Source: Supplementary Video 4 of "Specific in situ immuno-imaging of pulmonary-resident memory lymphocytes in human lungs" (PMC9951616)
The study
The authors develop a way to look for resident memory T and B cells in human lungs, using fluorescent antibodies and a fibre-based endomicroscope (KronoScan system, Panoptes fibre) that records fluorescence intensity and fluorescence lifetime together.

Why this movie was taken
It is an in vitro comparison for stained lung digest cells. Human peripheral blood mononuclear cells (PBMCs) were stained with FITC anti-CD69 (green channel, 498-565 nm) and PE-Dazzle anti-CD20 (red channel, 620-764 nm; CD20 is a B cell marker), spun down, resuspended in PBS and imaged in a black 96-well plate. Four panels, left to right: green intensity, green lifetime, red intensity, red lifetime. Colour bars run from 30 to 80 (intensity) and 0 to 5 (lifetime, unit not printed). Scale bar 100 µm. The system images at about 3 frames per second; a frame number is printed but no elapsed time. The paper does not identify the bright band at the top of the first frame.

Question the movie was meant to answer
What signal, if any, do stained blood cells give in each channel, by intensity and by lifetime?

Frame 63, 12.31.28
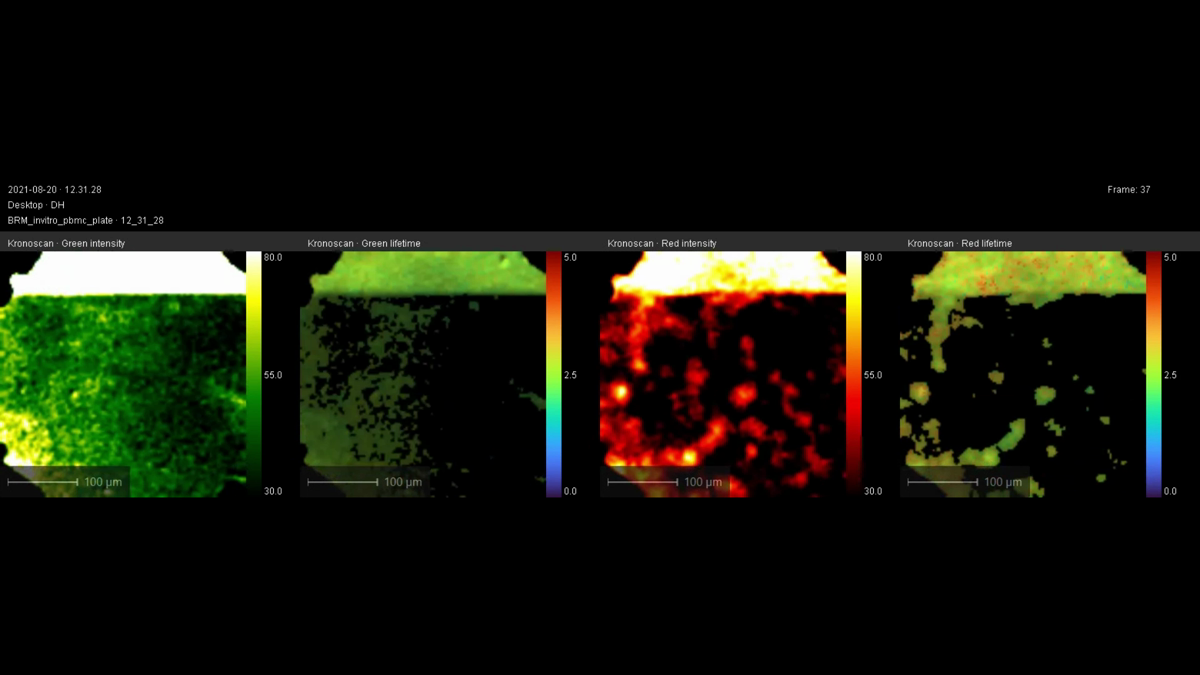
The cells here are human PBMCs: T, B and NK lymphocytes plus monocytes, out of the circulation and suspended in PBS. CD20 sits in the B cell membrane, so anti-CD20 should mark only a minority of them. CD69 opposes S1PR1, the receptor lymphocytes use to leave tissue (PMC10154026). Resident memory cells often keep CD69, while resting blood cells carry little, so blood should be a mostly CD69-low comparison for lung digest. The experiment asks whether bound antibody gives a cell-like signal, and whether lifetime helps separate it from background.

At this moment the CD20 channel holds scattered, separate bright bodies, consistent with labelled B cells, in a view that was almost empty less than a second earlier. Most span about 16-33 µm, wider than a single lymphocyte (about 7-10 µm), so they are probably clumps or cells blurred by the fibre optics; trapped dye or nonspecific binding remains possible. The CD69 channel shows a graded, speckled haze without clear cell bodies matching them, more like unbound FITC or background than a CD69-positive population.

CD20-channel lifetimes of the bodies, about 2.3-3.2, overlap those of the intense band that saturates both intensity channels, so lifetime does not yet set them apart. The band has straight borders, starting near the end of the previous frame and stopping early in this one. That fits a burst of roughly 0.1 s during line-by-line scanning, not a layer of cells; its cause is unknown.

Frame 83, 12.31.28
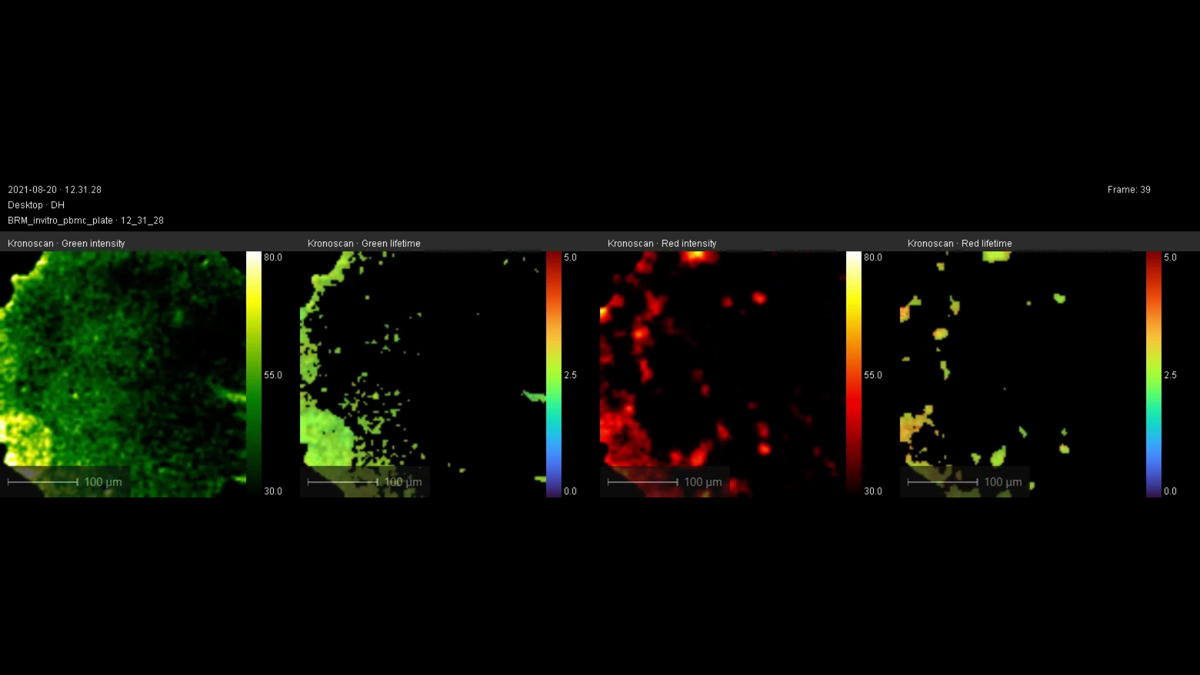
The stained PBMCs are probably being carried by fluid or probe movement rather than moving themselves. At about 3 frames per second this interval is under a second, yet the CD20-channel bodies are first replaced by a sparser set. A CD20 body and a compact CD69-channel body near it then shift the same way by roughly 15 µm in one frame step, while T cells in lymph nodes crawl only about 10 µm per minute (PMC4865483). The remaining CD20 bodies are smaller and dimmer, probably because labelled B cells or clumps are leaving the depth the fibre collects from; loss of CD20 would not be this fast.

The CD69 body, about 15 µm across, stands well above the haze without a CD20 signal of its own, then dims as it drifts. Because it moves with a neighbour it is not a fibre feature; it could be a CD69-bearing non-B cell, a monocyte binding antibody nonspecifically, or debris.

The CD69 haze, its bright corner patch and the streaks at the edge stay put, which strengthens the reading of background or material stuck to the fibre. The intense band has gone, so it was brief. Drifting CD20 bodies mostly read about 2.7-2.8, whereas the stationary corner reads about 3-3.1, a modest hint that lifetime may help separate them.

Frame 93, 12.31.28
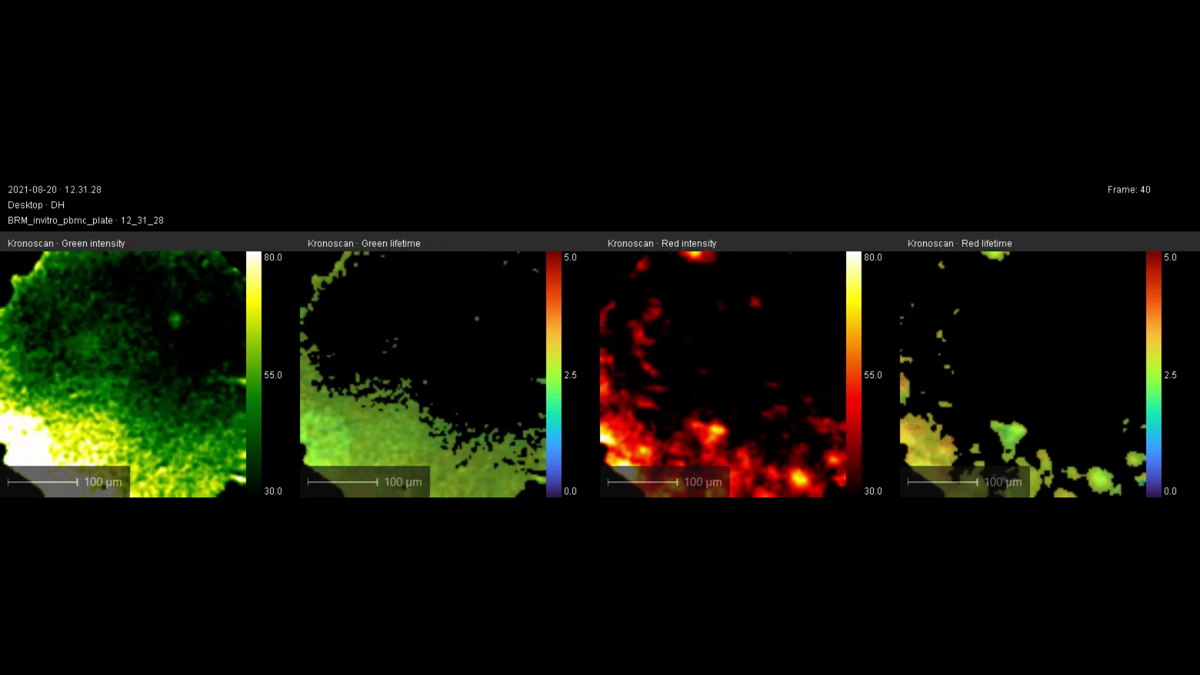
More stained material, probably cells together with labelled fluid, comes within the fibre's reach in about a third of a second. That is far too fast for PBMCs to migrate or make new CD69, so flow or the probe approaching the cells is the likely cause. Both channels brighten mainly in the part of the view scanned last, while bodies in the part scanned first hardly change. The signal therefore probably rose while this frame was being recorded, and the edge of the bright area need not be a front of cells swept in from one side.

In the CD20 channel, crowded bodies and clumps fill that part, as expected if B cells are arriving in clusters. The CD69 channel brightens there only as a diffuse, speckled glow, which fits unbound FITC or out-of-focus material and shows that the haze is not all stuck to the fibre.

The compact CD69 body, roughly 15 µm wide, stays within about 6 µm of its place and brightens slightly, still without a CD20 match. Its CD69-channel lifetime, in the few pixels shown, is about 2.3, against 2.5 in the glow. The CD20 clumps read about 2.4-3.1, mostly near 2.7, against about 3 in the corner, so the modest difference persists there.

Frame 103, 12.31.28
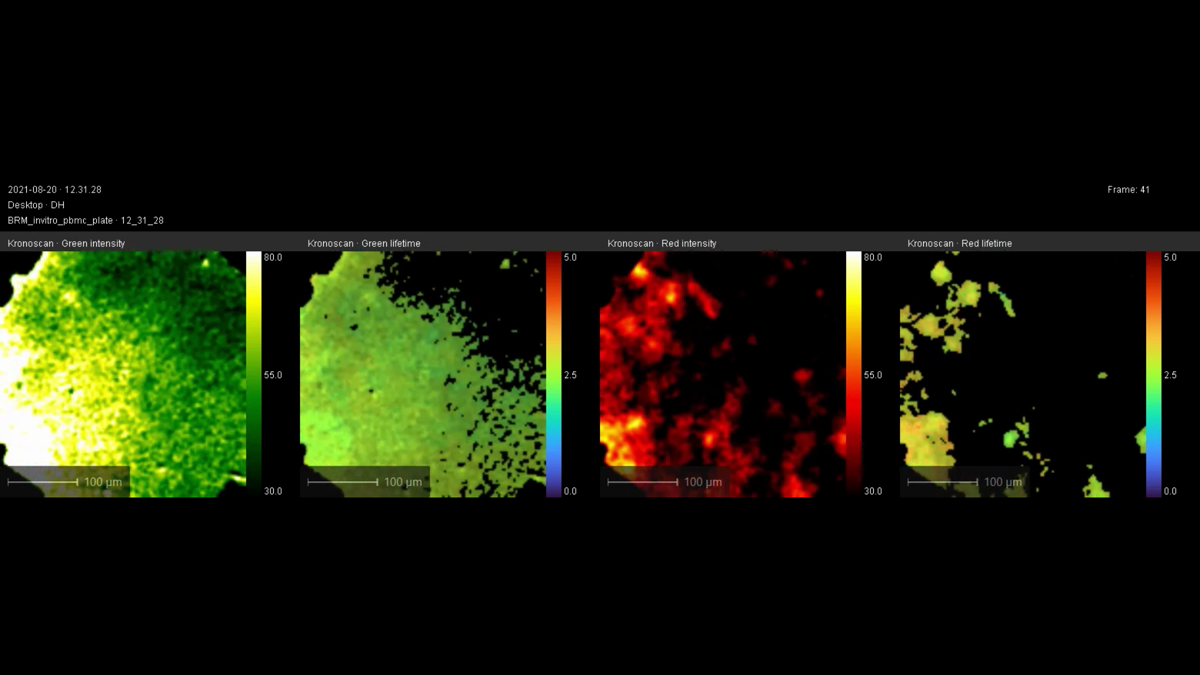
Labelled suspension continues to fill the fibre's reach and then starts to leave it. The CD69 channel starts this frame at about the level reached at the end of the last one, climbs through the first half of the scan, then falls again. A brief rise and fall over the whole view, from flow or probe movement, therefore fits better than a front advancing across the cells; neither lymphocyte crawling nor new CD69 expression could act in a third of a second.

The CD69 signal is mostly a continuous speckled sheet, again favouring unbound FITC or out-of-focus label. One body about 17 µm across rises above it and lies within about 5 µm of a CD20 body, so a few cells or clumps may carry both signals; a dead cell binding both antibodies would look the same. The earlier compact CD69 body no longer stands out, so it probably drifted away or was masked by the glow.

In the CD20 channel, clumps thin out in some places while others appear, consistent with B cell clusters being carried through, though they cannot be matched one to one.

CD69-channel lifetime stays even, about 2.5, so brightening has not changed it. CD20 bodies spread from about 2.4 to 3.0, most near 2.8, close to the corner's 3.0. This weakens the lifetime separation; overlapping background may be shifting the readings.

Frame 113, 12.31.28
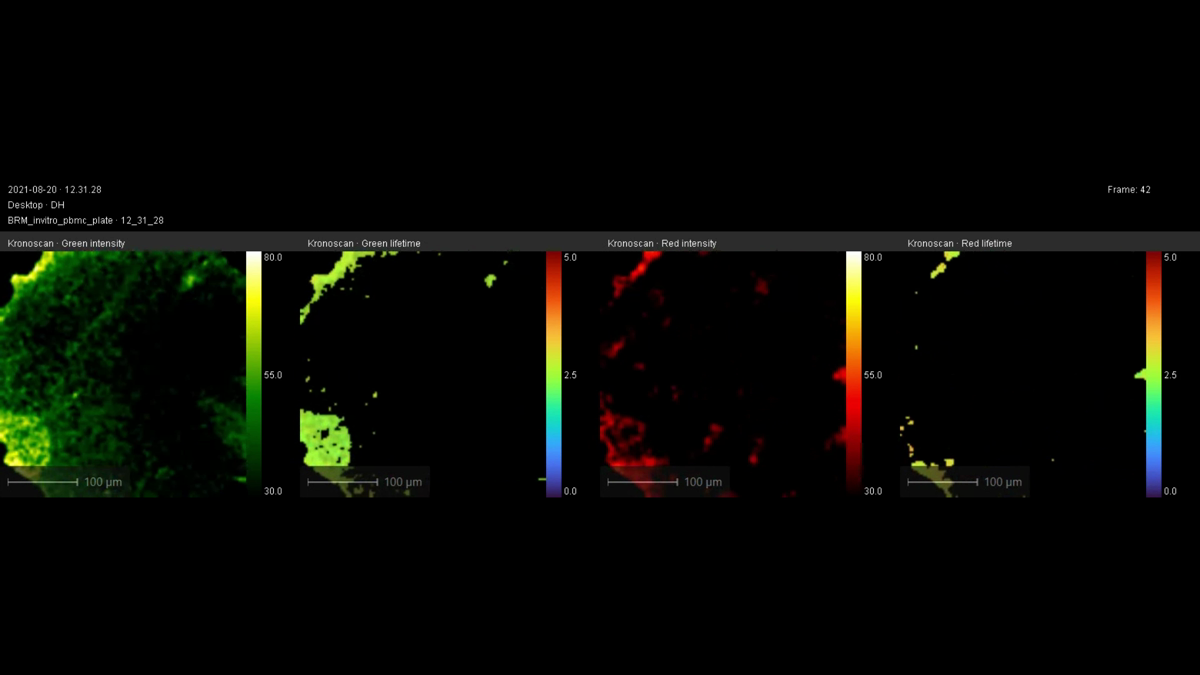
The labelled suspension has cleared from the fibre's view in a single frame step, probably because flow carried it off or the probe lifted away from it. Both channels collapse together within about a third of a second, too fast for the PBMCs to internalise CD69 or shed CD20, and the CD69 glow keeps fading as the frame is scanned. That sheet therefore belonged to passing fluid or out-of-focus material rather than to a lasting CD69-positive population. Only a few small, dim CD20 bodies remain, consistent with stray B cells or blurred clumps.

The corner patch survives in the same place with a sharp border, so its outline is probably set by the fibre, separate from the moving haze. One compact CD69-channel body, nearly 20 µm across, stands out again, without a CD20 match; its identity is still open.

Lifetimes remain only where signal is strong enough to display: about 2.5 for CD69-channel remnants, including the compact body, and roughly 2.4-3.3 in the CD20 channel. They still do not separate cells from background.

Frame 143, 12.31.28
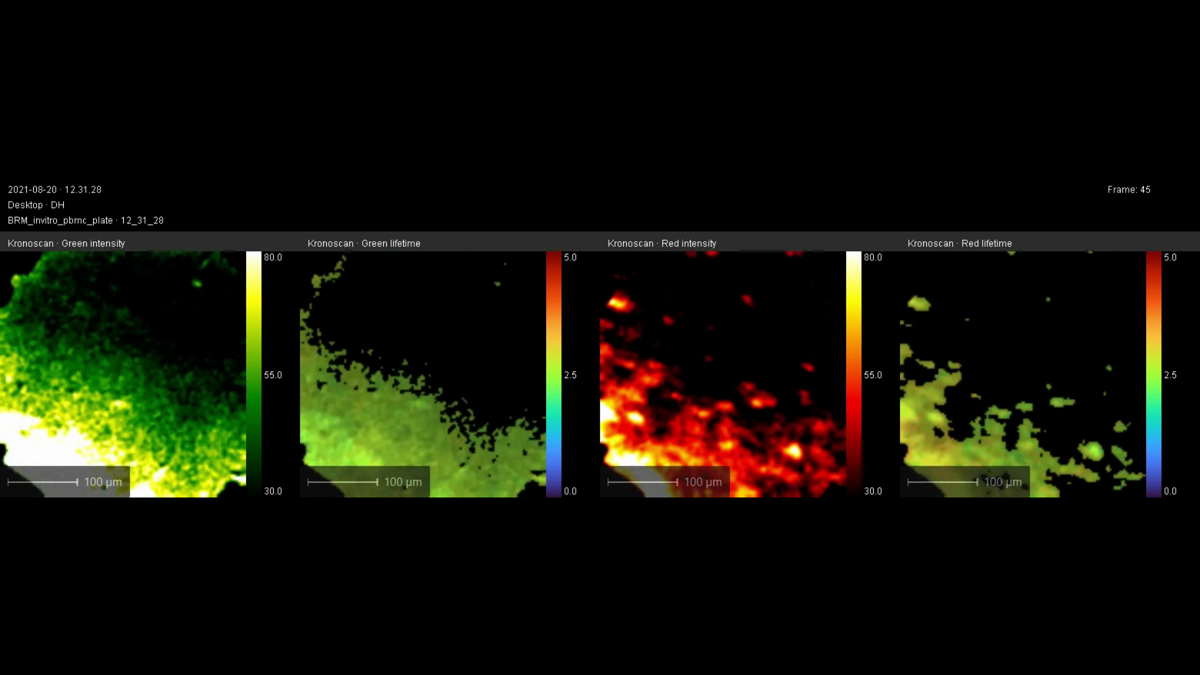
The stained PBMC suspension first all but vanishes from the fibre's reach, then returns within a single frame step. Signal rises steadily as that frame is scanned, so the bright region probably records an increase in time rather than a mass of cells 200 µm wide arriving from one side. One CD20 body stays within about 10 µm of its place as it enlarges and brightens, so the probe may be pressing toward settled cells rather than only meeting sideways flow.

While the view is almost dark, a compact CD69 body about 10 µm across shows clearly with no CD20 signal, and another like it appears in the next frame. Signal in only the CD69 channel is what a CD69-bearing T or NK cell would give, though a monocyte binding antibody nonspecifically or debris is equally possible.

The CD20 channel then packs bright bodies and clumps into the filled region, consistent with concentrated B cells. The CD69 channel shows a graded, mostly unresolved glow there, still favouring unbound FITC or out-of-focus label. The corner exceeds the CD69 display range and partly exceeds the CD20 range.

CD69-channel lifetime stays about 2.5-2.6. The CD20 bodies read about 2.5-3.0, mostly near 2.6, against about 2.9 toward the corner, a modest, overlapping separation.

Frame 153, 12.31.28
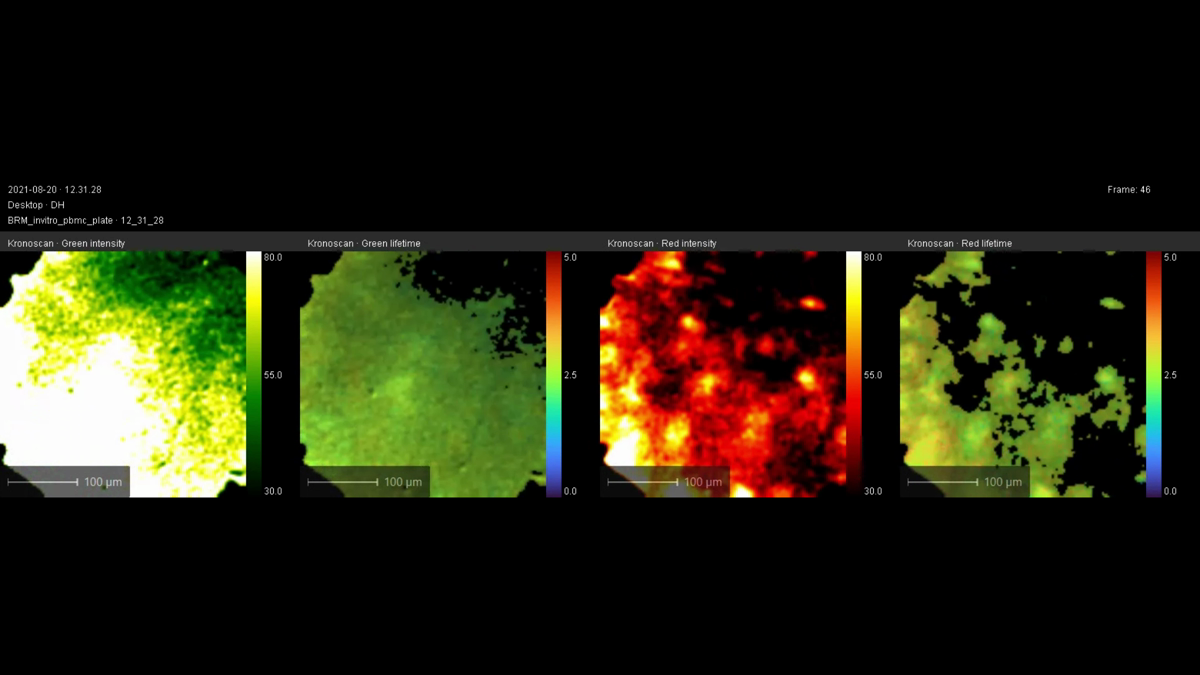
The suspension stays within the fibre's reach and grows denser: the frame begins near the brightness at which the last one ended and rises further during the scan, until labelled material fills most of the view. Continued flow or the probe pressing into settled PBMCs would explain this; new CD69 or CD20 expression could not.

CD20 bodies, probably B cells or their clumps, now stand out within a connected haze that may be out-of-focus cells or unbound antibody. The CD69 channel rises far more uniformly and exceeds its display range over about a third of the view. Even so it is not featureless: one compact body about 13 µm across lies within 5 µm of an isolated CD20 body, and a broader CD69 patch, visible only through the brightness of its lifetime display, overlaps a central CD20 body. Nonspecific binding, autofluorescence or some CD69 on a B cell clump could produce either.

Lifetime adds little here. The brightest CD20 bodies read about 2.5-2.6, against 2.6 in the haze around them, and the central patch has the same CD69-channel lifetime as its surroundings, about 2.5. Only the corner is clearly longer in the CD20 channel, near 2.9.

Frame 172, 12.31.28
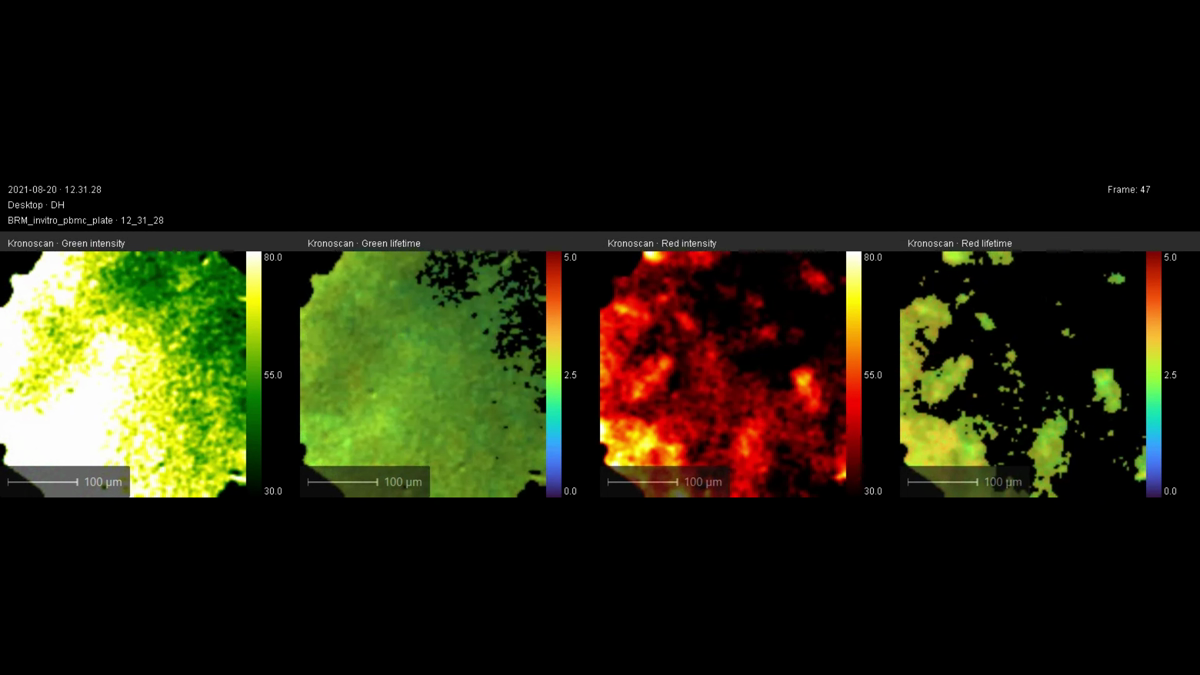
The stained PBMC suspension is being rearranged, and its two signals no longer rise and fall together. In one frame step the bright CD20-channel area is roughly halved and the central bodies fade or leave, while an elongated clump, probably several B cells, appears where there had been a gap. One body near the far edge stays almost in place but broadens, so movement is uneven, as expected from swirling fluid or a tilting probe.

The CD69 channel keeps nearly the same average brightness. It even gains in the part scanned first, as expected if the increase came during the previous scan, after that part had been passed. A simple probe withdrawal should dim both labels, so the CD69 glow probably has a largely separate source, such as unbound FITC, though saturation hides part of its behaviour.

The central CD69 patch fades together with the CD20 body it overlapped, so that faint signal may have been cell-associated. CD20 bodies read about 2.3-3.0, mostly near 2.7, against 2.9 at the corner, so lifetime separation remains slight.

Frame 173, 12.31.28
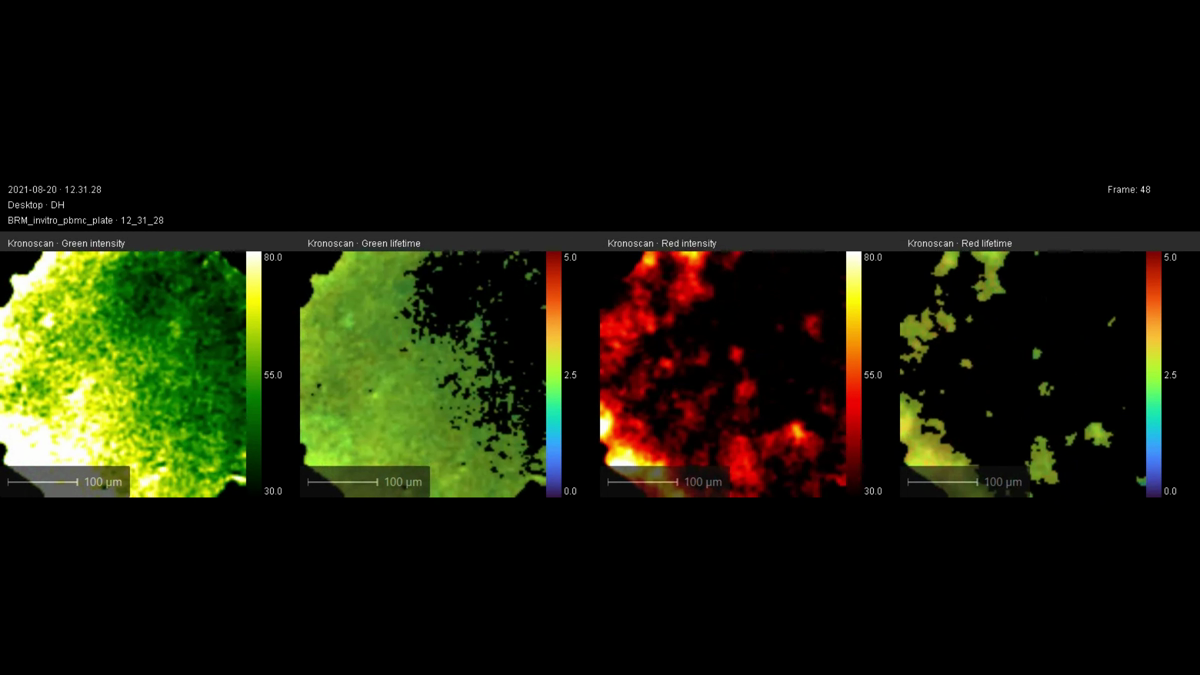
The labelled suspension is thinning out again, probably because flow carries it away or the probe lifts slightly. In one frame step the connected CD20 haze largely drops below the display floor, leaving separate bodies and clumps roughly 20-40 µm across, consistent with B cells or aggregates that outshine loose or out-of-focus label. Clearance is uneven: a CD20 clump appears near the edge of the view where signal had been weak, while the central elongated clump is lost, so the suspension is being rearranged as well as diluted.

The CD69 channel dims too, and its saturated area shrinks toward the corner. This joint fall shows that both signals may share the same moving fluid, even if their sources differ. With less saturation hiding it, one CD69 body about 20 µm across stands out within about 7 µm of a CD20 body, while most CD20 bodies still have no CD69 counterpart. The glow itself therefore still favours unbound FITC or background, with an occasional dual-signal body in it.

CD20 bodies read about 2.2-3.0, mostly near 2.8, against 2.9 at the corner, so lifetime separation has almost gone.

